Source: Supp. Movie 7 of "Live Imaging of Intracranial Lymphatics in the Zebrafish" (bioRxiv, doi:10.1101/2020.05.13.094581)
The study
The authors use confocal microscopy through the intact skull of living, anaesthetised zebrafish to examine lymphatic vessels inside the head, their development and their function.

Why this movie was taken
It belongs to the part on immune cells. The fish is a living adult casper (pigment-deficient) Tg(mrc1a:egfp); Tg(lyz:DsRed2) double transgenic, soaked in 0.0005% oxazolone for 3 h to raise neutrophil numbers in the cranial region. Green is mrc1a:eGFP, which marks lymphatic vessels and also separate perivascular cells (FGPs). Magenta is lyz:DsRed, which marks neutrophils. Blood vessels carry no label of their own. The view is a single Z plane, dorsal, rostral to the left. The labels and a schematic are at right; the schematic's red box marks the approximate imaged area, at the boundary of optic tectum (dark grey) and cerebellum (light grey). The on-screen label reads "Real Time" at the start and "Sped Up 15X" at the end, so playback speed changes. No clock or scale bar is visible in the frames checked.

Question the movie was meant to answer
Where are neutrophils relative to the intracranial lymphatic vessel and its surroundings, and how, if at all, do they move?

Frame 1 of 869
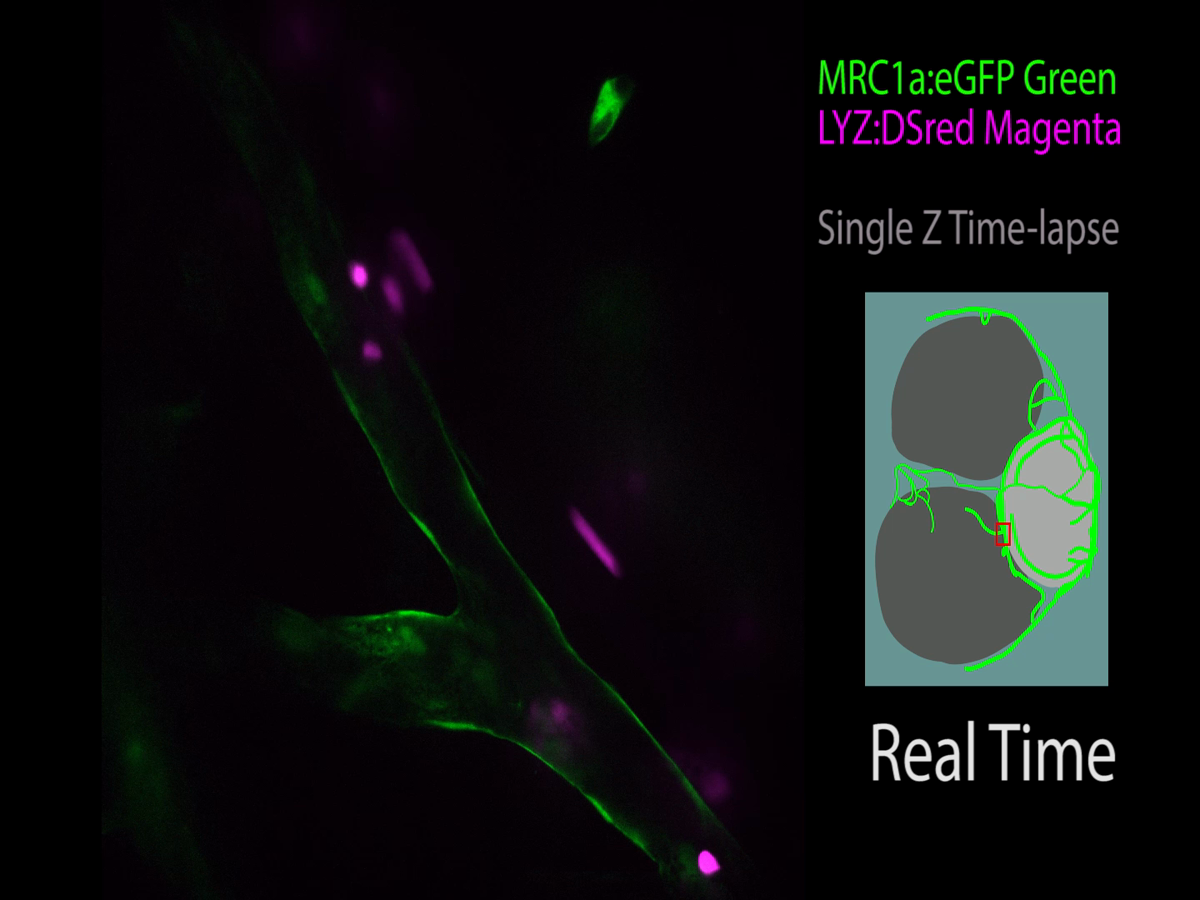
An intracranial lymphatic vessel runs along the boundary between optic tectum and cerebellum, and the experiment asks whether neutrophils travel inside it, beside it or in neighbouring blood vessels. Its mrc1a:eGFP-positive endothelium appears as two thin walls around a dark lumen, because a single optical plane cuts the tube lengthwise; a side branch joins it, with the endothelial surface showing where the plane grazes the wall. In other tissues, lymphatics take up fluid and immune cells and carry them slowly, whereas blood carries leukocytes quickly. A separate, compact mrc1a-positive cell away from the vessel is probably an FGP, a perivascular cell that may mark the course of an unlabelled blood vessel.

Oxazolone was used to raise neutrophil numbers here, and several lyz:DsRed neutrophils are already present. Compact ones lie within or over the vessel outline, near its rostral part, at the branch junction and at the far end; dimmer ones are probably above or below the plane, so one plane cannot prove they are in the lumen. Outside the wall, other neutrophils appear as straight streaks roughly parallel to the lymphatic. These could be cells smeared by rapid blood flow during scanning, or cells squeezed lengthwise in a narrow capillary. Their movement should separate these possibilities.

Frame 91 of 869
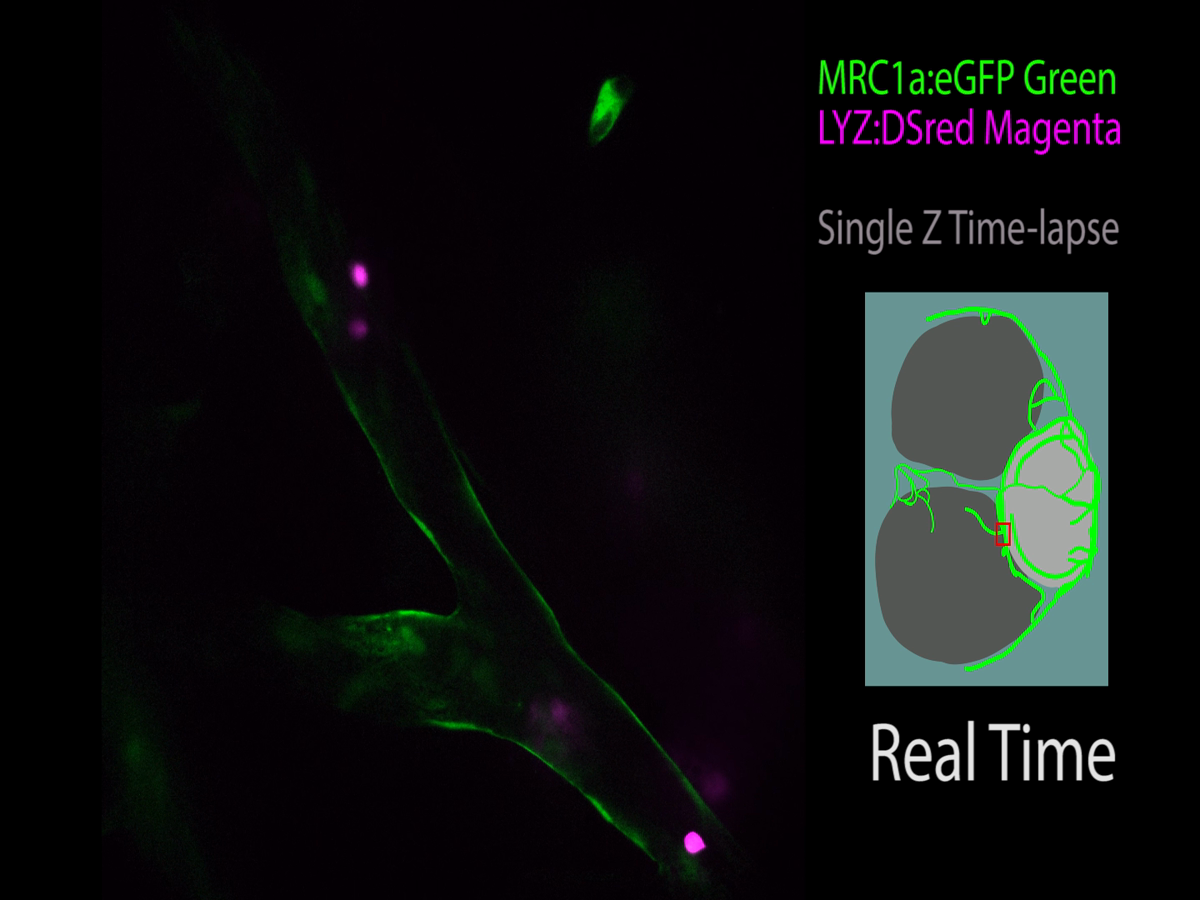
Neutrophils are moving in two very different ways on either side of the lymphatic wall. Outside it, each bright cell is caught in only one scan; its fading in and out comes from blending between scans, about 18 frames apart. Successive bright cells lie about six to nine cell diameters farther caudal each time, so one fast cell may be heading caudally, though separate cells could give the same pattern. That turnover favours blood flow in an unlabelled neighbouring vessel over cells wedged in a capillary, and the longest streaks are probably cells smeared as the scan passes.

Within the lymphatic outline, the bright caudal neutrophil and the dimmer rostral one both advance steadily toward the rostral end, which by the schematic also leads toward the midline. Each covers about one cell diameter while the walls and the probable FGP stay put, so this is not tissue drift. If the real-time label holds, that takes a few seconds. Neutrophils crawling inside mouse lymphatics manage about 4 µm per minute (PMC5347029), roughly half a diameter, so carriage by slow lymph flow is much the better explanation. The bright rostral neutrophil and the dim cell at the junction do not move; they may be adhering to endothelium, or lie outside the lumen in depth.

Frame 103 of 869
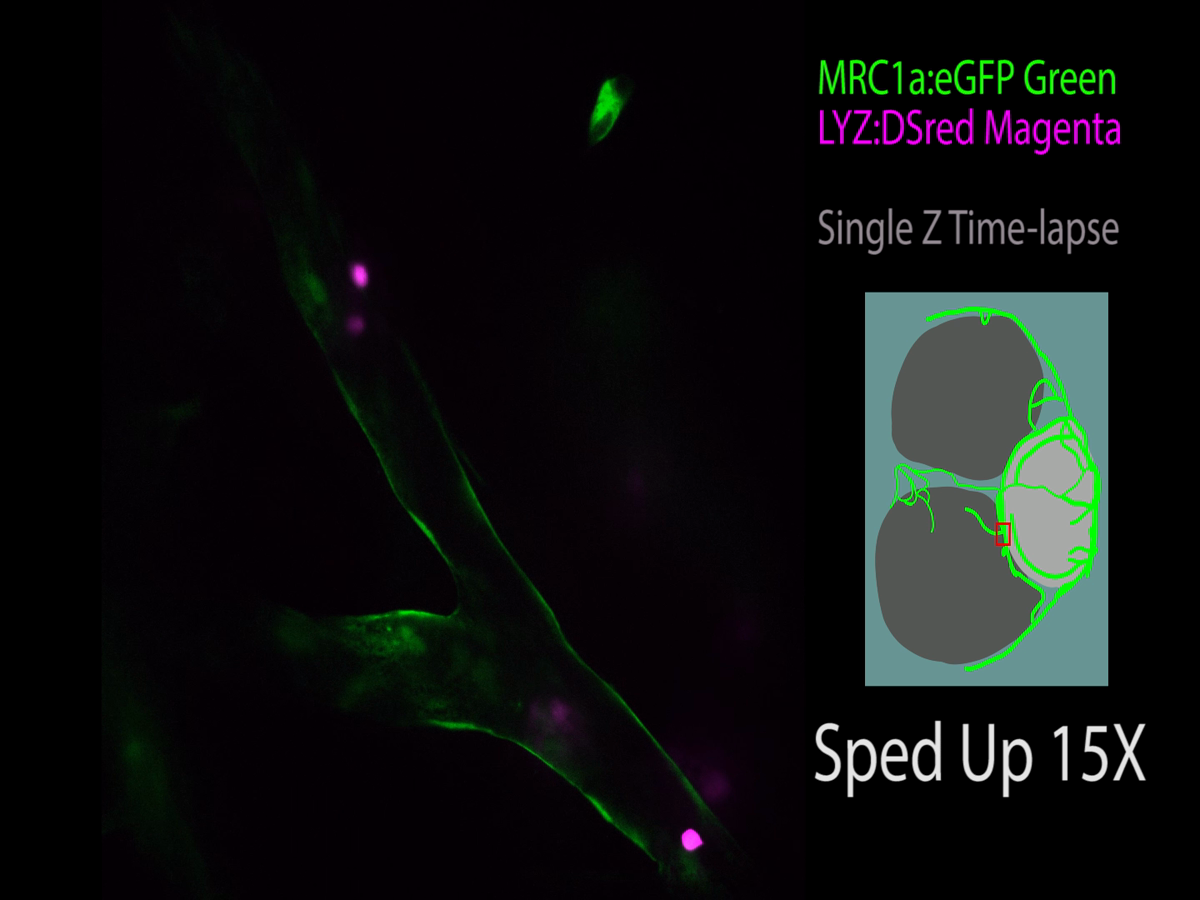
The two mobile neutrophils within the lymphatic outline are still creeping rostrally, each by about a quarter of its own diameter. The dimmer rostral cell closes slightly on the bright neutrophil ahead of it, which stays put, as does the faint cell at the junction. The two movers are far apart yet keep a similar direction and step, which fits a shared slow lymph flow. The caudal cell is also compact, without the stretched shape typical of many migrating neutrophils.

Playback switches to 15X in this interval, after one scan has been held on screen, and the cells continue from their earlier positions, so this is a continuation of the recording and not a replay. Because the switch falls between these frames, the step cannot be turned into a speed. Outside the wall, no bright streak is caught at either moment; a faint, out-of-focus neutrophil beside the caudal wall persists, so not every cell there is being swept along.

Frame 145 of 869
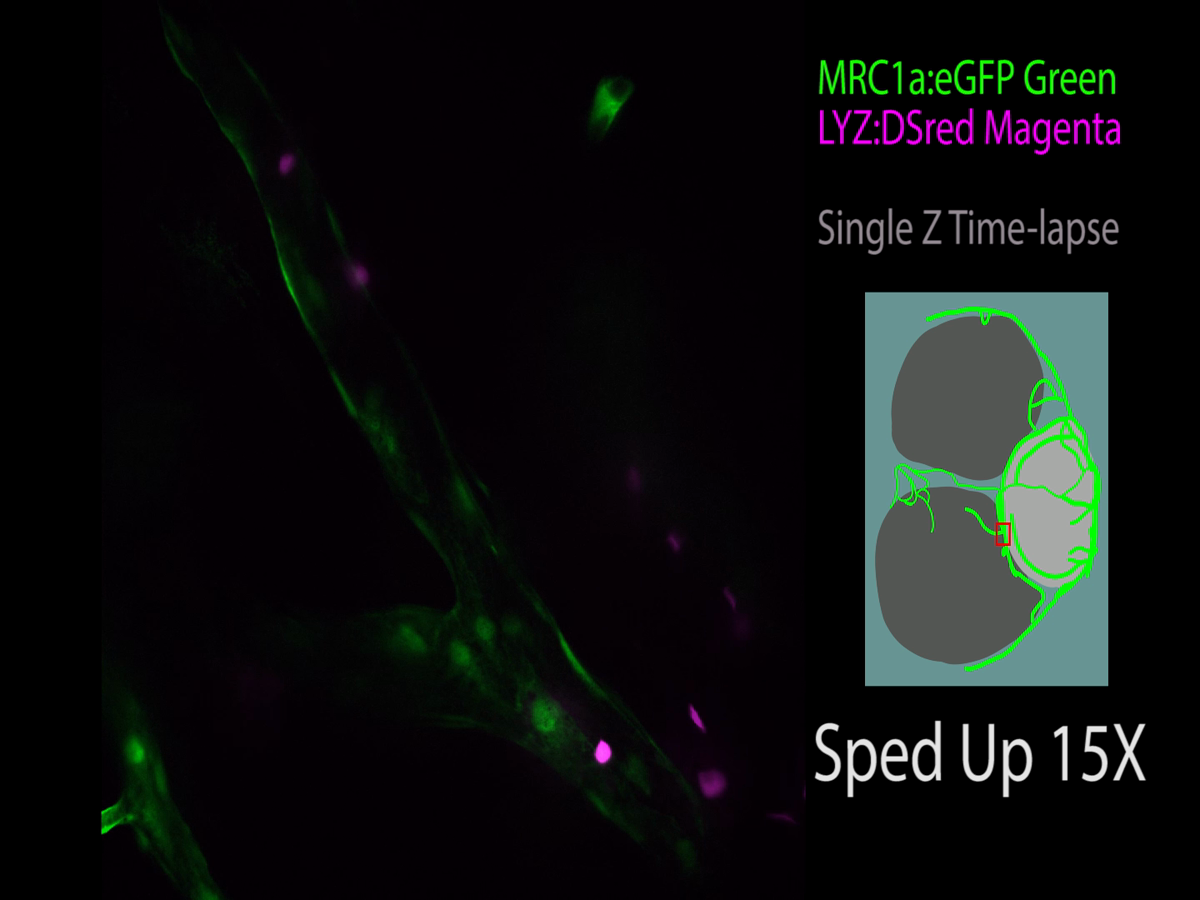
Two neutrophils keep travelling rostrally along the lymphatic, and the rostral one now passes the stationary neutrophil without dislodging it. The held cell is therefore probably adherent, or outside the stream at another depth. The caudal cell moves toward the branch junction, covering about two-thirds of the rostral cell's distance. Transport is therefore not uniform, as expected if lymph flow varies with vessel width and distance from the wall. The caudal cell is teardrop-shaped for part of the time, which hints at contact with endothelium, but it keeps the brisk pace set earlier, too fast for ordinary crawling.

Outside the wall, neutrophils appear as brief spots or rows of streaks that change at every sampled moment, again favouring blood flow in an unlabelled vessel. A row may be several cells or one fast cell recorded repeatedly. The faint neutrophil beside the caudal wall holds its place.

The focal plane shifts late, grazing the lymphatic wall and revealing rounded mrc1a-positive patches, probably endothelial nuclei; dimming of the stationary neutrophil and loss of the junction cell are therefore not evidence of departure.

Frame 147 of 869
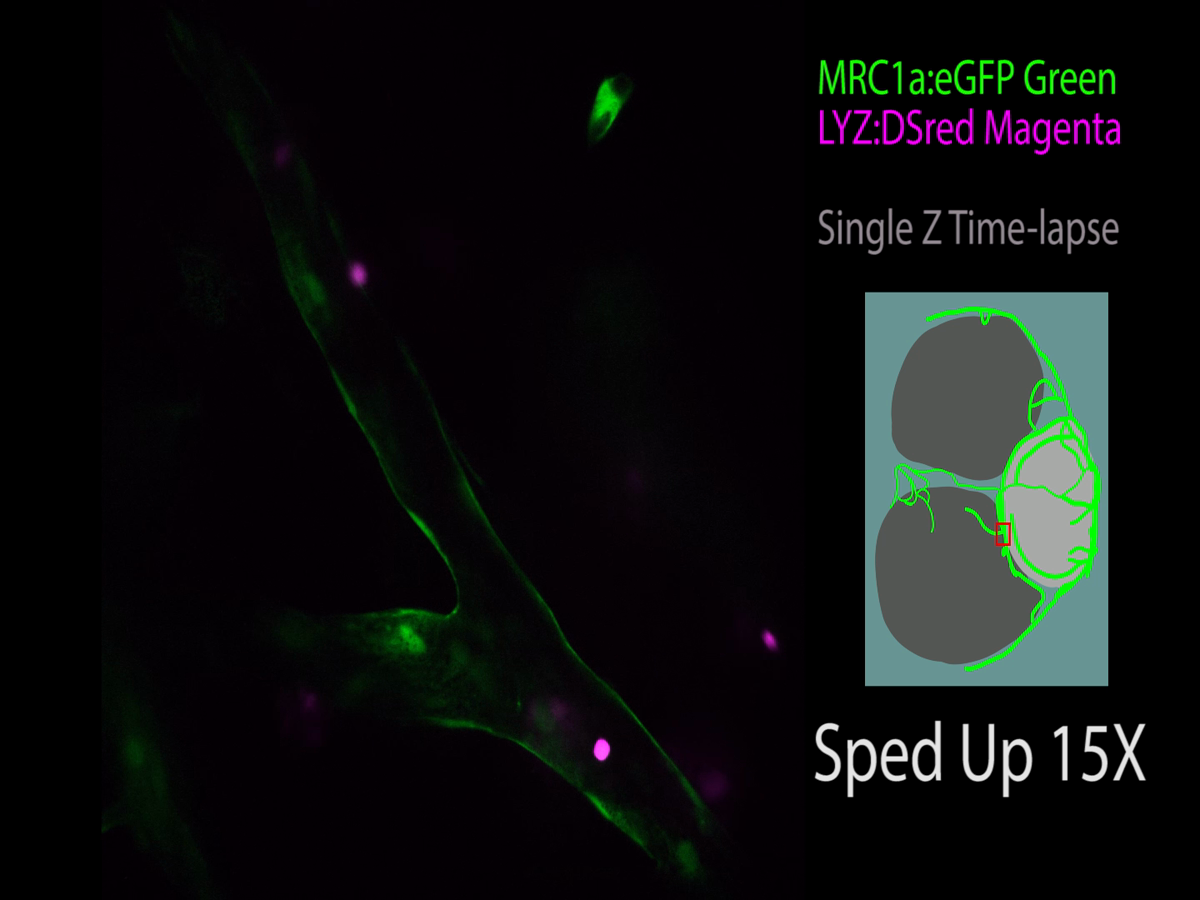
The mobile neutrophils now look more securely placed in the lymphatic lumen. As the focal plane shifts back, both caudal walls sharpen and the endothelial patches fade; the caudal neutrophil stays bright between them, clear of either wall. The rostral mover was sharpest a moment ago, when the plane cut the lumen at its end of the tilted vessel, and now dims as that end leaves focus. Its slight further rostral shift is too small to interpret, and the caudal cell barely moves.

The junction neutrophil returns faintly and the stationary one brightens in place beside the wall, confirming that neither had left. That position fits adhesion to endothelium, although it could lie just outside. The caudal cell is round again, so its brief teardrop shape is weak evidence for crawling.

Outside, the row of streaks has given way to one short, bright neutrophil, as expected for rapid blood transit. The neutrophil beside the caudal wall remains but dims with the refocus.

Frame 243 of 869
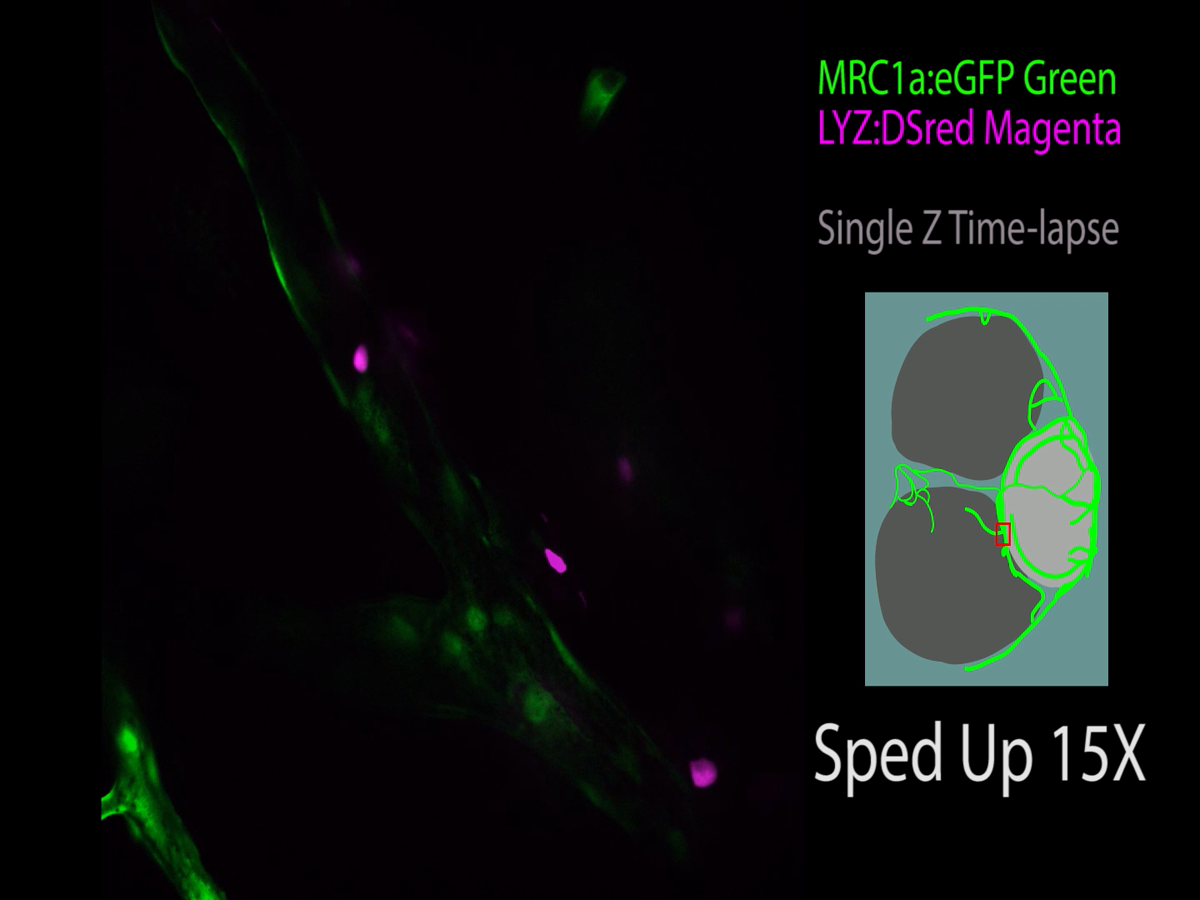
Lymph flow carries the caudal neutrophil through the wide junction and then much faster beyond it. Once past the fork and in the narrower rostral vessel, the cell moves two to more than three times as fast, before easing late in the interval. Fluid speeds up where a tube narrows, and inflow from the side branch could add to this. Its earlier lag therefore does not argue against flow, and crawling would not explain such a burst. The rostral mover fades toward the far end and is lost from view, while the stationary neutrophil stays beside the wall as the newcomer approaches it, consistent with adhesion or a position outside the stream.

The focal plane shifts late, bringing probable endothelial nuclei into view near the junction and hiding the faint junction neutrophil. The same shift sharpens the long-fixed neutrophil beside the caudal wall, supporting a resident position outside the lymphatic. For most of the interval short streaks in the neighbouring path are too fast to follow. In the last few scans one bright cell can be followed through three views, heading caudally by four to five cell diameters each time, opposite to the lymphatic cell.

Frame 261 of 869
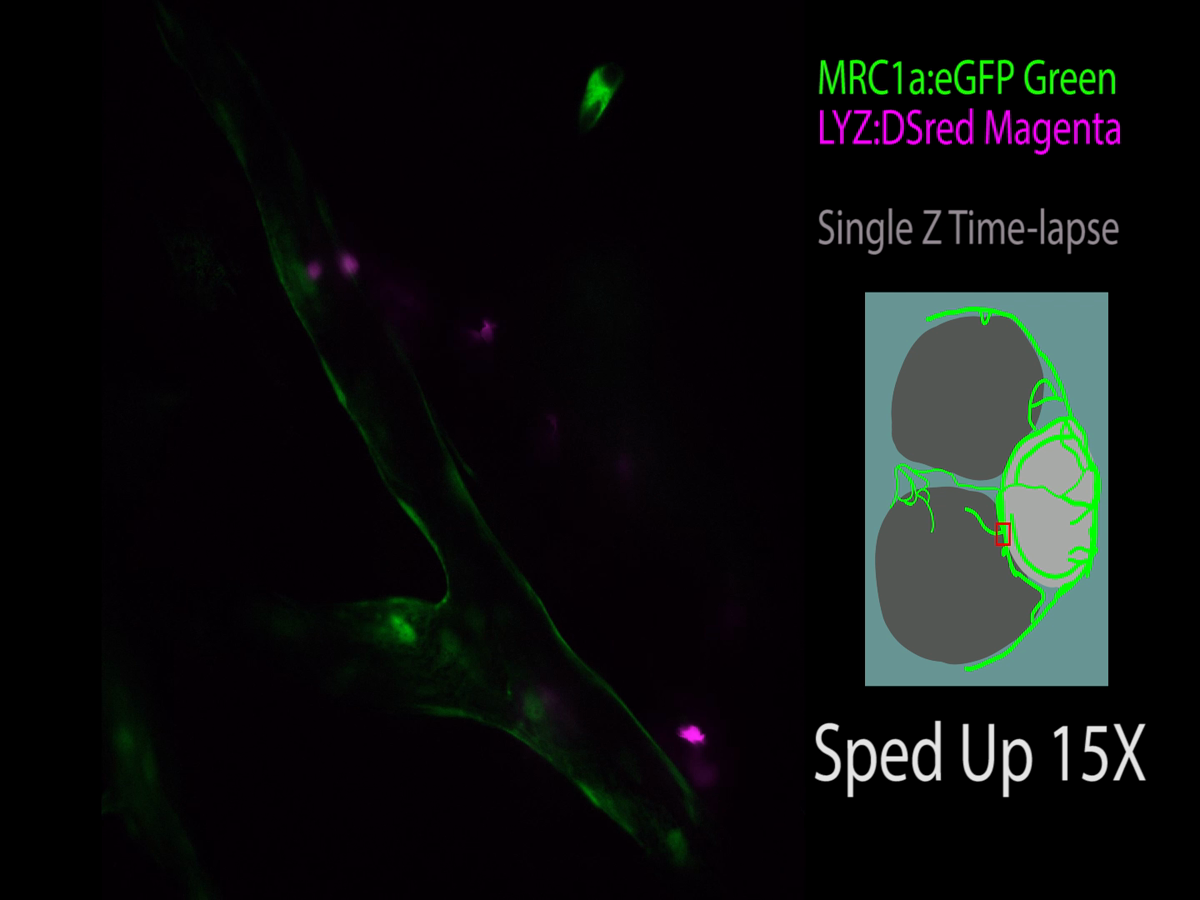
The lymphatic neutrophil keeps moving rostrally and draws level with the stationary cell, but on the other side of the lumen. It covers several of its own diameters in small, somewhat uneven steps, stays compact and never reverses. That repeats the earlier mover's approach and again fits lymph flow carrying one cell past another held at the endothelium or just outside it. Crawling is still possible here, because the mover ends close to the opposite wall.

The stationary neutrophil brightens and the junction cell reappears when focus returns to the lumen late in the interval, so neither has left. The same refocus dims the mover, which is not evidence that it leaves.

Outside, neutrophils can now be followed from one moment to the next, and they travel caudally, opposite to the lymphatic cell. One bright cell runs the length of the path and slows as it reaches the resident neutrophil beside the caudal wall; it is the bright cell there at the end. A second, fainter cell follows about half as fast again. Both move about ten or more times faster than the lymphatic cell. This supports transport in a blood vessel, with cells at different speeds in different parts of the stream.

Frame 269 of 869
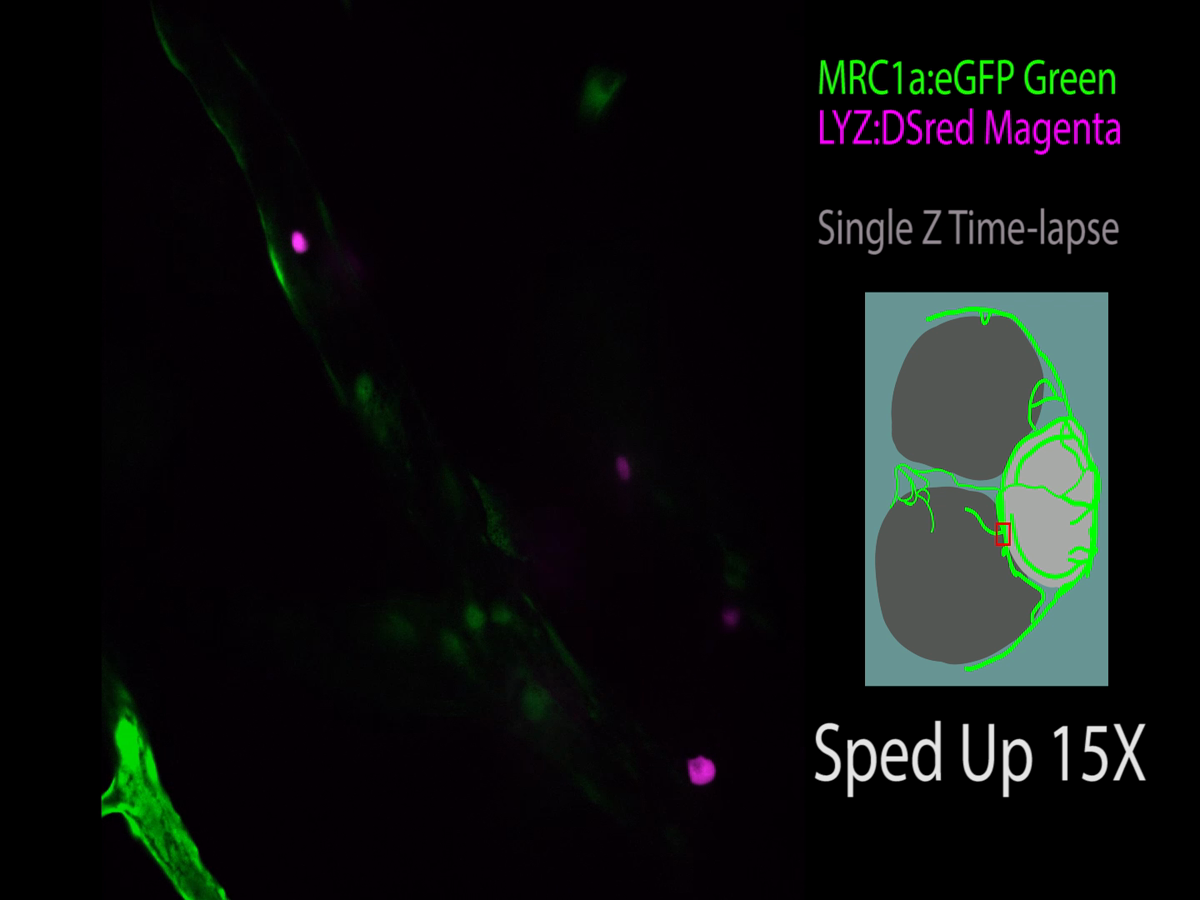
The mobile neutrophil keeps drifting rostrally in the lymphatic and now moves ahead of the stationary cell, advancing by about its own diameter each time it is caught. A late focal shift then brings it into sharp focus as a compact cell between the two rostral walls, clear of both. That places it more securely in the lumen, favours carriage by lymph, and corrects my suggestion that it might be crawling close to the opposite wall. The stationary neutrophil fades in place in this plane, so it sits at a different depth, and the two probably passed without touching.

Outside, the bright neutrophil that had slowed beside the caudal wall slips past the resident cell and continues caudally, dimming as it goes, so it was not arrested. The resident cell stays and sharpens into a round body. Two fainter neutrophils farther from the lymphatic also sharpen in place, so several are parked outside it, either in tissue or stuck in unlabelled vessels.

The vivid mrc1a-positive structure beyond the side branch, perhaps another lymphatic segment, was already faintly present; it has come into focus, not grown.

